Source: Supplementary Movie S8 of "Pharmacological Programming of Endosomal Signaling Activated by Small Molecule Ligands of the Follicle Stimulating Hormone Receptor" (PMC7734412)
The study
The authors use HEK 293 cells expressing human follicle-stimulating hormone receptor (FSHR), a G protein-coupled receptor, to compare its natural hormone FSH with small-molecule ligands (B3, T1, T2) for effects on receptor trafficking and cAMP signaling, and to test the part played by the endosomal adaptor protein APPL1.

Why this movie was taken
It belongs to the live recycling experiments with APPL1 knockdown. The cell is expected to be treated with APPL1 siRNA and stimulated with an agonist for 5–20 min, most likely T1 (10 µM); the file has no caption, so the ligand is inferred from file order and is not certain. FSHR carries SEP, a pH-sensitive GFP, on its extracellular end: it fluoresces at neutral pH, as at the cell surface, and is dim in acidic vesicles. Single greyscale panel, TIRF microscopy (fluorescence close to the coverslip), 37°C. Acquired for 1 min at 10 frames per second; the printed clock runs from 0 to 59 s. No scale bar is shown.

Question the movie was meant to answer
In an agonist-stimulated cell with APPL1 depleted, are receptor exocytic events seen at the plasma membrane, and how often?

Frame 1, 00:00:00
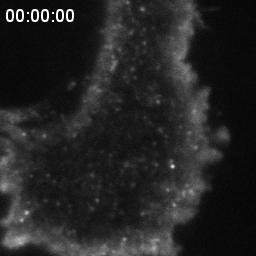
This HEK 293 cell carries FSHR, a Gs-coupled receptor that raises cAMP, with SEP on its extracellular end, so the signal mainly reports receptor facing neutral medium at the adherent surface. Agonist-activated FSHR is internalised and, in earlier work, sorted largely through very early endosomes, where the adaptor APPL1 supports its return to the plasma membrane. Receptor in an acidic carrier is quenched; when the carrier fuses, its lumen meets the medium and SEP should flash, then fade as receptors spread in the membrane. With APPL1 presumably depleted and agonist (probably T1) already present, the movie asks how many such fusions remain.

At the start, the cell still holds plenty of FSHR at its surface. Receptor is spread through the membrane and looks strongest along the ruffled, lobed margins, probably because thin, folded edges put two membrane layers into the evanescent field; closer adhesion there could also contribute. Across the dimmer central footprint, receptor also sits in scattered small puncta, a few of them bright, including one inside the right-hand margin. These could be receptors clustered in clathrin-coated pits, carriers that are not fully acidified, or fresh fusions. One frame cannot separate them: only abrupt appearance followed by spreading would identify exocytosis.

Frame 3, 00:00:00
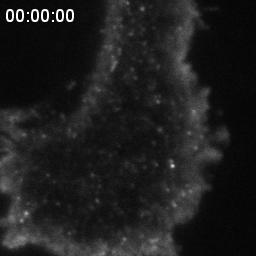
Over these first 0.2 s, the cell shows no clear receptor delivery: no punctum flares abruptly and then spreads into the surrounding membrane. The brightest FSHR spot, inside the right-hand margin, stays in place beside its fainter neighbour, as do the pair near the lower left edge and several dimmer puncta in the upper footprint. That persistence makes a very brief burst with rapid receptor dispersal less likely for these spots. They are more probably receptors held in clathrin-coated pits or in tethered carriers that are not fully acidified, although a slowly dispersing fusion could look the same over so short a time.

Diffuse receptor signal across the cell already falls by nearly a fifth while the outline barely moves. Loss this fast and widespread is more likely early SEP bleaching than a wave of endocytosis. So brief a window cannot yet show whether APPL1 depletion lowers the recycling rate.

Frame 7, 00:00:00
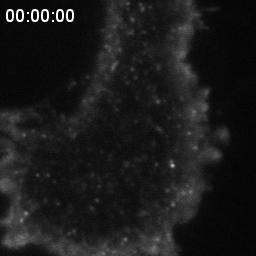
Over this fraction of a second the cell still shows no convincing FSHR delivery: no punctum flashes and then spreads into a widening halo. The clearest change is in a receptor punctum inside the right margin, in the middle of the footprint. It starts round, then stretches into a short oblique streak and dims while staying near its original place. A carrier starting to move, or a short tubule tilting through the evanescent field, would fit; fusion is less likely because no flare preceded the fading.

A faint punctum also becomes visible beside an existing one in the lower-left footprint and stays compact. It may be a carrier approaching the membrane, or receptor gathering in a pit, since simple appearance does not prove fusion. The brightest spot and its neighbour remain fixed, which further favours held receptor over fresh, rapidly dispersing cargo. Diffuse margin signal keeps weakening modestly, consistent with continued SEP bleaching.

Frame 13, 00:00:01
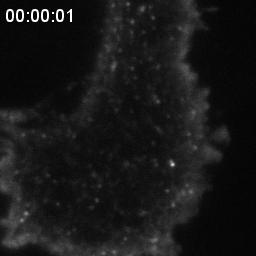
The cell still shows no FSHR fusion over this half-second or so: no punctum flares and spreads into the surrounding membrane. The small change is at a receptor punctum in the upper right footprint, which gains a fainter extension on the side away from the right margin while its core stays put. A short tubule swinging into the evanescent field, or a second carrier or cluster arriving beside it, would fit. The gradual onset and lack of a halo argue against exocytosis.

The oblique streak below it, which I had suggested might be a carrier starting to move, has stayed in place, so a tethered tubule or elongated receptor cluster now seems more likely. The brightest spot and the lower-left pair also persist, consistent with held receptor. Some faint puncta dim without spreading, which could be slight axial movement or bleaching. About one second without a fusion still says little about the recycling rate under APPL1 depletion.

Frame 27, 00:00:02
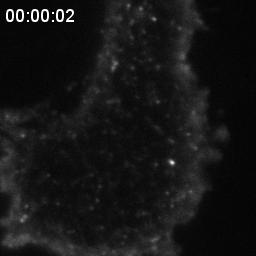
The cell now delivers FSHR to its surface, in the first clear fusion of the movie. At about 1.5 s, just beyond the extension noted beside the upper right punctum, a barely visible spot flares within about 0.1 s, then spreads into a patch more than twice as wide over the next 0.2 s and thins away over about half a second, while the neighbouring punctum stays compact. A sharp flash followed by widening is what SEP should do when a carrier's lumen meets neutral medium and its receptors diffuse into the plasma membrane. A carrier merely approaching the coverslip would brighten without spreading. The extension may have been the arriving carrier, but that link is a guess.

Elsewhere, receptor puncta rearrange: the lower-left pair draws closer together, and the brightest spot merges with its neighbour without a halo, probably carriers shifting locally. A faint short streak in the upper footprint suggests another tubule. Exocytosis therefore persists despite the presumed APPL1 depletion, but one event in under three seconds cannot set a rate.

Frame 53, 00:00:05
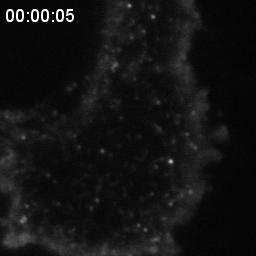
The cell delivers FSHR twice more. At about 3.1 s, close to the site of the fusion at 1.5 s, a spot flares from almost nothing within 0.1 s and widens into a diffuse patch that thins over about 0.5 s. Two fusions so near each other hint at a preferred delivery site, although chance is possible. At about 4.9 s, a compact receptor punctum in the upper footprint, held in place for at least half a second, abruptly gives way to a wide patch that fades over a few tenths of a second. A docked, incompletely acidified carrier that then fused would explain both the waiting punctum and the sudden spread.

Other receptor arrivals look less like fusion. One punctum appears within about 0.4 s in the middle of the footprint but then stays compact for roughly a second, so receptor in a newly arrived, incompletely acidified carrier, or a fusion whose receptors remain clustered, is likelier than rapid dispersal. A close pair also becomes visible near the lower right margin, without a halo. The short streak in the upper footprint breaks down, whereas the oblique one persists, supporting a tethered structure. Three fusions in about five seconds show that recycling is not abolished in this cell.

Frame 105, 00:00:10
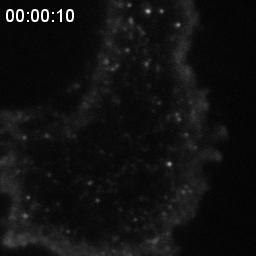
The cell keeps delivering FSHR while more compact puncta gather near its adherent membrane. A spot flashes and spreads at about 5.4 s, near the two earlier fusions in the upper right footprint; another does so at about 7.1 s in the upper footprint after a compact phase of about 0.2 s, and a third at about 8.7 s in the left footprint. A fainter flash near 6.3 s, in the middle, probably belongs with them. Each fades within about half a second, as receptors diffuse away.

Other receptor arrivals behave differently. Near the top, bright puncta appear between about 7 and 9 s, including one beside the right margin, and stay compact for a second or more without a halo, so incompletely acidified carriers docking, or fusions whose receptors stay clustered, fit better. Pits gaining receptor usually brighten more slowly.

In the upper left footprint, a bright punctum becomes part of a ring of puncta by about 6–7 s, then a looser arc. Several carriers grouped together, or an endosome with receptor-rich domains on its rim, could produce this. The oblique streak shortens, briefly resolves into two spots near 8 s and is gone by 9 s, so any tether was temporary. The brightest spot barely drifts.

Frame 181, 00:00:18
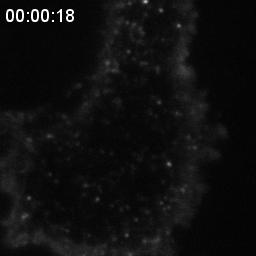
The cell keeps rearranging FSHR-bearing structures near its adherent membrane, and delivery slackens: only two faint flashes spread, one in the middle of the footprint at about 14.4 s and one in the lower right at about 17.7 s. Both widen and thin within about half a second, so they are probably small fusions carrying few receptors.

The ring-and-arc structure in the upper left footprint closes again, becomes a U by 12–14 s, then fades to one main punctum with a dim remnant. A second, fainter ring forms higher up by about 15–18 s. Such cycling favours tubulating endosomes with receptor-rich rim domains, or shifting carrier groups, over fixed pits.

Bright receptor near the top creeps several spot-widths out toward the edge of the field, so it probably rides a moving carrier, whereas the punctum inside the right margin stays put. The upper punctum and the right-margin cluster each dim over seconds, and a mid-lower one is lost within about 1 s. None of these leaves a halo, so withdrawal or acidification fits better than exocytosis. A compact punctum also arrives near the lower margin from about 14 s and persists.

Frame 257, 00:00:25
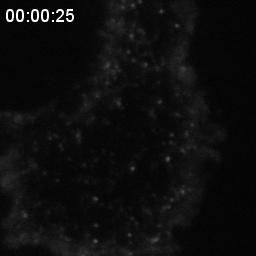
The cell delivers FSHR in a burst, with four fusions in under three seconds. The strongest of the movie so far comes at about 20.7 s, left of centre in the lower footprint: a spot appears where almost nothing was visible, peaks within 0.1 s, widens more than threefold over the next 0.3 s and thins away by about 22 s. So complete a sequence is hard to explain except as a carrier opening to neutral medium and its receptors diffusing into the membrane. Weaker flashes then spread in the lower middle footprint at about 21.1 s, near the lower margin at about 22.0 s, and in the upper left footprint at about 23.3 s. The sites lie far apart, so the cluster in time may be chance.

Other arrivals stay compact. One punctum appears mid-footprint between about 21 and 22 s and another near the lower margin at about 21 s; both persist to 25 s, though the second dims, favouring docked, incompletely acidified carriers. Two puncta inside the right margin last only a second or two and leave no halo.

The brightest spot creeps about one spot-width while the upper right punctum holds still, so a loosely tethered carrier seems likelier than a fixed pit. Near the upper ring, short curved threads around 23 s strengthen the case for tubulating endosomes.

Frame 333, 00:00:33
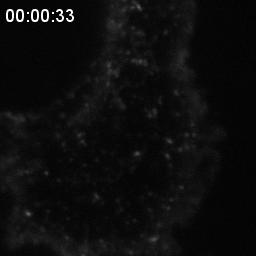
The cell delivers FSHR in at least three more places. At about 28 s a punctum in the left footprint brightens over 0.2 s, then spreads into a broad patch and thins, as expected when a docked carrier fuses. At about 31.6–31.7 s two more flashes widen almost together, one in the upper left footprint and one in the lower left, and a fainter one follows between them near 32.3 s.

The bright punctum inside the right margin behaves differently. It appears at about 28.3 s, dims while moving toward the top of the cell, brightens abruptly at about 28.9 s, stays compact for roughly 0.7 s and is lost. A moving carrier shifting in the evanescent field fits best; a pore that opened and closed without releasing receptor is possible.

The cell also shows its clearest receptor-bearing tubule so far. Between about 26 and 30 s, a thin bridge links a punctum in the right-central footprint to a dimmer patch; by 31 s the patch becomes a short rod, and by 33 s it breaks into small spots. An endosomal tubule bending and dividing would fit, though one tilting through the evanescent field could look similar. In the upper footprint, puncta line up into a row from 29 s onward, perhaps along another tubule. The mid-footprint and lower-margin arrivals are lost by about 28 s without haloes.

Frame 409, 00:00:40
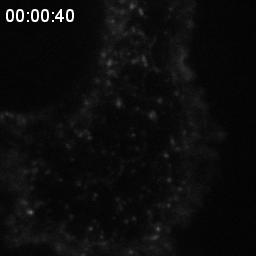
The cell continues to deliver FSHR, with three clear fusions, all left of centre in its middle and lower footprint. At about 36.2 s a flash spreads beside a persistent punctum, which itself is unchanged. At about 37.3 s a faint spot flares, widens into a conspicuous patch within 0.2 s and is gone by about 38 s. At about 38.3 s a third, lower down, does the same more weakly, and a faint flash near the left margin at about 36.1 s may be another. Fusion beside a lasting punctum shows that compact receptor sites and delivery sites can adjoin without being the same structure.

A sharp punctum that brightens in the lower-left footprint from about 38.6 s is different: it stays compact for roughly a second and dims without spreading, so a carrier visiting the membrane is likelier than fusion. The bright mid-footprint punctum is lost by 34 s without a halo.

Several FSHR-bearing structures also compact. The right-central patch that had broken into small spots becomes one diffuse blob by 34–35 s, dims, then tightens into a single rounded punctum by 39–40 s, and the irregular streak to its upper left condenses by about 37 s and persists. Tubules or receptor-rich domains retracting into their parent endosomes would fit, though axial movement could look similar. This recombination weakens the suggestion that the patch was a dividing tubule.

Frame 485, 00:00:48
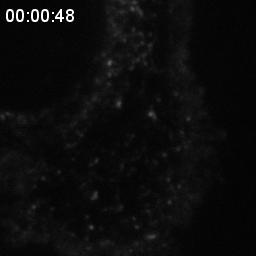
The cell delivers FSHR once more, and clearly, at about 42.6 s in the lower-left footprint, close to the site of the strong fusion at 20.7 s. A spot appears within about 0.1 s, stays compact for roughly 0.3 s, then opens into a wide patch that thins over about half a second. The short wait suggests that receptors lingered at the fusion site, or that the pore opened slowly, before they spread. A second flash at about the same time lies at the very bottom of the field and is only partly visible. No spreading flash is seen after that up to 48 s.

The right-central body that had tightened into one punctum reopens into a curved arc by 42–43 s, extends a thin process toward its upper right neighbour at 44 s, then draws back to a bright head with a short tail by 47–48 s. An endosome repeatedly extending and retracting a tubule would fit, though tilting could look similar. The compact body to its upper left stays in place, so this is not whole-cell drift.

In the upper footprint, a bright rod is lost between 42 and 43 s, and small puncta form a beaded chain by 45–48 s, perhaps receptor-rich domains along tubules. A lower-left punctum enlarges without dispersing, and the long-lived lower-left edge punctum fades by about 44–45 s without a halo, so withdrawal or acidification is likelier there than delivery.

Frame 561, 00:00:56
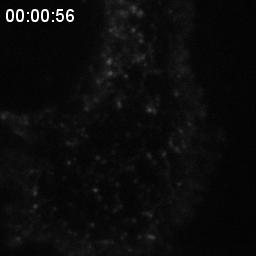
The cell keeps reshaping its FSHR-bearing compartments near the membrane, now without a convincing fusion: no flash spreads over these eight seconds, in contrast to the repeated deliveries up to about 43 s. Weak flashes were still visible at 42 s, when the diffuse signal had already faded, so a real lull is more likely than a failure to see events, although bleached cargo would be harder to detect.

The right-central body swaps its head-and-tail form for a wedge with a short upward process at 50 s, then two side-by-side lobes by 53–54 s. The lobes never separate, and by 56 s one dominates with faint extensions, so receptor-rich domains shifting within one endosome fit better than division; two closely apposed carriers remain possible.

In the upper footprint, the beaded chain joins into a nearly continuous curved streak at 49 s, then breaks into puncta. This supports my guess that the beads lay along a tubule.

A punctum appears in the lower-left footprint by 49 s and stays compact to 56 s, favouring a docked carrier or clustered receptor over dispersing cargo. Receptor signal along the upper left margin broadens at 52–53 s, then recedes, but no preceding flash links it to delivery.

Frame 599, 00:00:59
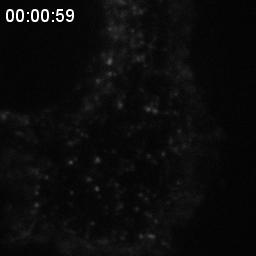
The cell ends the minute still remodelling FSHR-bearing compartments. The two-lobed right-central body sends out a thin process toward the right margin: a small spot lies just beyond it at 58 s, and by 59 s a faint beaded thread reaches farther while both lobes stay put. An endosome extending a tubule, probably along a microtubule, would fit; a small carrier leaving along the same path is also possible. This strengthens the case for one tubulating endosome over two apposed carriers.

A receptor punctum in the left footprint brightens from about 58 s over an existing dim patch, stays compact for about a second, then loses its bright core within about 0.1 s, leaving only that patch. Because nothing spreads, a carrier withdrawing or a compartment acidifying fits better than delivery. A neighbouring punctum gains signal but stays compact.

Over the minute, agonist-exposed FSHR occupies mobile near-membrane compartments and also returns to the surface: 17 flashes spread clearly into the membrane, with about six fainter ones, all before about 43 s. Exocytosis therefore continues under the presumed APPL1 depletion. Whether it is slower than normal cannot be judged from one cell without a matched control.

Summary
FSHR is a Gs-coupled receptor that, in earlier work, is internalised after activation and sorted through very early endosomes, where APPL1 is needed for its recycling (PMC5732320). SEP is quenched in acidic carriers, so fusion should appear as a flash followed by spreading. At 0 s this cell holds receptor across its adherent membrane, strongest along the lobed margins, with scattered puncta. Diffuse signal falls by about a third within the first second and is faint by 59 s, probably mainly through bleaching, though internalisation may contribute. The cell repeatedly delivers receptor: spots flare within one or two tenths of a second, widen and thin over about half a second. Clear fusions come at about 1.5, 3.1, 4.9, 5.4, 7.1, 8.7, 20.7, 21.1, 22.0, 23.3, 28.1, 31.6, 31.7, 36.2, 37.3, 38.3 and 42.6 s; none is convincing afterwards. Other puncta arrive and stay compact for seconds. Receptor also sits in rings and arcs (6–18 s), a beaded chain (45–49 s), and a right-central body that condenses by 40 s, reopens, forms two lobes by 53–54 s and extends a thin process by 59 s.

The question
Yes, exocytic events are seen. I count 17 clear fusions in the minute within the visible footprint, plus about six fainter or partly visible ones (near 6.3, 14.4, 17.7, 32.3, 36.1 and 42.5 s). Compact flares near 29, 39 and 58–59 s do not spread and are not counted. Recycling is therefore not abolished under the presumed APPL1 depletion. In published work APPL1 knockdown strongly reduces such events for the related LH receptor (PMC5732320), but this movie alone cannot show a reduction for FSHR. One uniform set of criteria picks out 17 flashes in this cell, not all of them the events counted above, and about 1, 3, 20, 40 and 59 in five other cells of the study. Their treatments are not labelled and their brightness differs, so no cell can be used as the matched control. Without a control-siRNA cell, proof of knockdown and a certain ligand, APPL1's contribution stays open.

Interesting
1. Fusions at 1.5, 3.1 and 5.4 s lie close together in the upper right footprint, and those at 20.7 and 42.6 s also neighbour each other. The cell may have preferred delivery sites; chance or crowding of carriers could do the same. I am sure of the events and unsure of the clustering. Mapping many events against microtubule ends and exocyst, with and without nocodazole, would test it.

2. The cell still delivers receptor despite presumed knockdown, then falls quiet after about 43 s. Residual APPL1, an APPL1-independent route or newly made receptor could supply the fusions; the lull may be chance. Staining APPL1 in the filmed cell, rescuing with resistant APPL1 and blocking synthesis with cycloheximide would separate these.

3. The right-central body repeatedly changes shape from 26 to 59 s, and no spreading flash was found at it. It could be an endosome that extends and retracts tubules. I am moderately sure of the remodelling and unsure of its identity. Its visible SEP suggests a weakly acidic lumen. Co-imaging APPL1, EEA1 and a sorting nexin, and briefly acidifying the medium to quench surface receptor only, would test both ideas.

